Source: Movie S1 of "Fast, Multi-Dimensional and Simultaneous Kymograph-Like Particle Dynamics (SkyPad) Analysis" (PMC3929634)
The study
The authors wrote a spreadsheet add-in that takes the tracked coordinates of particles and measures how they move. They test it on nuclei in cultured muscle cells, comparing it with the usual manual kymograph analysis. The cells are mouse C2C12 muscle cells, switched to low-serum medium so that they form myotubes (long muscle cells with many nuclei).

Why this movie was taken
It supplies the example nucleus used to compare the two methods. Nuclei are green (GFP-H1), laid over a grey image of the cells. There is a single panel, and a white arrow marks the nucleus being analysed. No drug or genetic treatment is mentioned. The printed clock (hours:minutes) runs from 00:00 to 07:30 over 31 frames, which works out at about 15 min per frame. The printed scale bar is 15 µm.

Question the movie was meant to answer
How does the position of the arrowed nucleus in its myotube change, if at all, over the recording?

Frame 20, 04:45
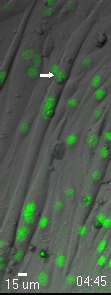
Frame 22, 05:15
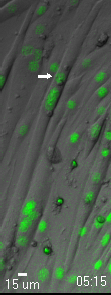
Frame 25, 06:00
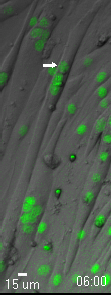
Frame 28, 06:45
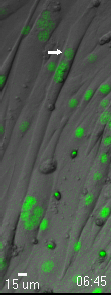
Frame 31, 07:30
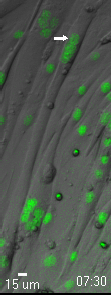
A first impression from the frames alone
A wandering nucleus switches to directed transport when a moving nuclear cluster reaches it. Frames: the arrowed nucleus makes small reversing steps until 05:15. It then moves nearly 70 µm in the cluster's direction, with partly matched pauses, and all the nuclei end in one file. Known: nuclei in shared myotube cytoplasm are moved by microtubule motors. Inference: a nucleus may be recruited by contact pushing, by sharing the cluster's polarised microtubules, or by cytoplasmic flow ahead of the cluster. Its edge-to-edge gap at departure is only a few µm, and it briefly outpaces the cluster, which is awkward for pure pushing. Recruitment of one nucleus by a travelling cluster is not part of the simple centration-then-spacing picture.

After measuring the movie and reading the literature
Moving nuclear pack carries a wandering nucleus along
In one filmed encounter in a cultured muscle cell, a nucleus that had only wandered for over five hours began a long one-way run just as a travelling pack of nuclei reached it from behind, and it stayed at the front of the pack until the film ended.

What cannot be tested here comes first: with no microtubule or membrane marker, 15-min sampling and one encounter, the cause and mechanism of this event are inferred. What is seen is its timing and what follows.

A myotube is one cell with many nuclei, so nuclei can meet head to tail inside a narrow tube. The first reader proposed that a wandering nucleus was recruited into directed transport when a travelling pack reached it.

The observation holds in the one encounter filmed. In a straightened view of the tube, the arrowed nucleus stays within 16 µm for 5 h 15 min. A pack about 40 µm long sets off from lower in the tube and closes the gap from 149 to 9 µm at about 0.74 µm/min. The nucleus does not flee ahead of it; it drifts about 14 µm back, no more than its earlier wander. In the next 15 min the gap closes, the nucleus reverses, and 9 of 9 steps are forward: about 67 µm at 0.50 µm/min, at the head of the pack. Perhaps 19 µm of that is shared tissue motion. A green nucleus at the tube's margin, probably in another cell, is passed and not carried.

The interpretation is partly supported. Contact is the likeliest cause, but the two clues offered against simple pushing do not survive measurement. The gap at departure is a sampling effect: the pack front advances 13 µm in the interval in which a 9 µm gap closes. The apparent outpacing reflects the pack shortening by about three pixels at contact and recovering; its front keeps pace with the nucleus. Nor do the supporting clues prove a push. The pack's slowing after contact is within its earlier variation, and the matched steps depend on the window chosen (r = 0.54-0.82). Forward flow is disfavoured because a particle ahead moves backward.

Long runs do not need a pack: the paper's 18 kymographs contain many, and a lone nucleus in Movie S2 runs faster. Chance timing therefore remains possible. I saw no second pick-up in Movie S2.

The paper reports and plots the switch from oscillation to directed motion, and its kymograph shows the pack arriving underneath, without comment. Travelling clusters, microtubule motors and interacting neighbours are known. I found no printed account of a pick-up, but the likeliest sources were closed to me. I judge it a real, unremarked example of a known kind of movement, best explained by contact.

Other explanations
1. Capture by polarised tracks or short-range microtubule coupling from the pack, without body contact: about 18%. For: myotube nuclei nucleate microtubules and carry kinesin at poles and junctions. Against: no forward motion while the gap closes from 149 to 9 µm. It cannot be separated from pushing within the 15-min contact interval.

2. Independent start of the nucleus's own run, with coincidental timing: about 15%. For: long runs are common without reference to packs: 18 published kymographs with median speed 0.25 µm/min and median distance 84-100 µm; Particle 2 runs at 0.71 µm/min; several other green tracks in this film reach 0.45-0.53 µm/min over their best 135 min, though some are probably single cells crawling or linking errors. This partly meets the first reader's own refutation test. Against: timing within one interval and lasting cohesion.

3. Forward cytoplasmic flow ahead of the pack: about 4%. Against: as the pack approaches, the nucleus and a surface particle ahead of it move backward (168.5 to 155.5 px, frames 17-22). The particle is only a rough flow marker and its track is unreliable after frame 22.

4. Whole-tube stretch or drift as main cause: about 4%. For: one surface particle moves about 29 µm forward over frames 17-30 and neighbouring tissue creeps up several px. Against: the particle at the nucleus's rear stays at 137.5-141 px through frames 22-28 while the nucleus advances about 25 px; it moves forward only later (147.5 px by frame 31).

5. Nucleus in a separate cell over the tube: about 4%; no membrane marker, but the outline and single file argue against it.

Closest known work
Nearest opened, beyond the source: PMC3859928 (opened in passages, Folker and Baylies review). It says myonuclei can move 'as either individuals or as clusters' to the neuromuscular junction (citing Englander and Rubin 1987), move by microtubules, kinesin-1 and dynein, and may interact. Same: clusters travelling in muscle cells. Left as new: only that one resting nucleus starts to travel when such a cluster arrives, in one film.

PMC3929634 (opened, all text): the source; same nucleus and same switch plotted; pack not discussed.

PMC6775114 (opened in passages): kinesin and nesprin-1 at junctions and outer poles of nuclear chains in human myotubes; a physical basis for a pack moving as a unit. Fixed cells, no encounter.

PMC5640514 (opened in passages): nuclear-envelope microtubules and kinesin spread C2C12 nuclei; loss causes clustering. No pack encounter there.

PMC6013246 (opened in passages): fits Drosophila muscle nuclear positions with microtubule repulsion between neighbours; compatible with one nucleus pushing another, but static positions.

PMC8500715 (opened in passages): SkyPad on primary myotubes; control nuclei 0.16 µm/min and 32% of time in motion; no encounter analysis there.

Not readable: PMC2117039 (Englander and Rubin 1987), not in the open collection. Cadot 2012 and Wilson and Holzbaur 2012 were seen only as cited. My searches found no report of a pick-up, but these closed papers are where it would most likely be described, so novelty is not established.

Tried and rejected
Recruitment at a distance: rejected, as no forward response occurs while the gap closes from 149 to 9 µm.
Attraction of the nucleus towards the pack: the 14 µm retreat is within its earlier 15.8 µm range and a particle ahead retreats too, so not claimed.
Outpacing as evidence against pushing: explained by pack length.
Pack slowing as evidence of load: dropped, since the pack was slower still in 3 of 4 intervals in frames 12-16, before contact.
Step correlation: kept only as weak, because it depends on the window and shares an edge.
Global drift: patch registration gave inconsistent local motion, not a common shift. Whole-frame registration was discarded because the overlay arrow biases it, and the first template track of the tube particle slid along the tube edge and was discarded.
Lagged velocity correlation failed through missing points and was not pursued; too few steps at 15-min sampling.
First tracking script stopped on missing values and was redone.

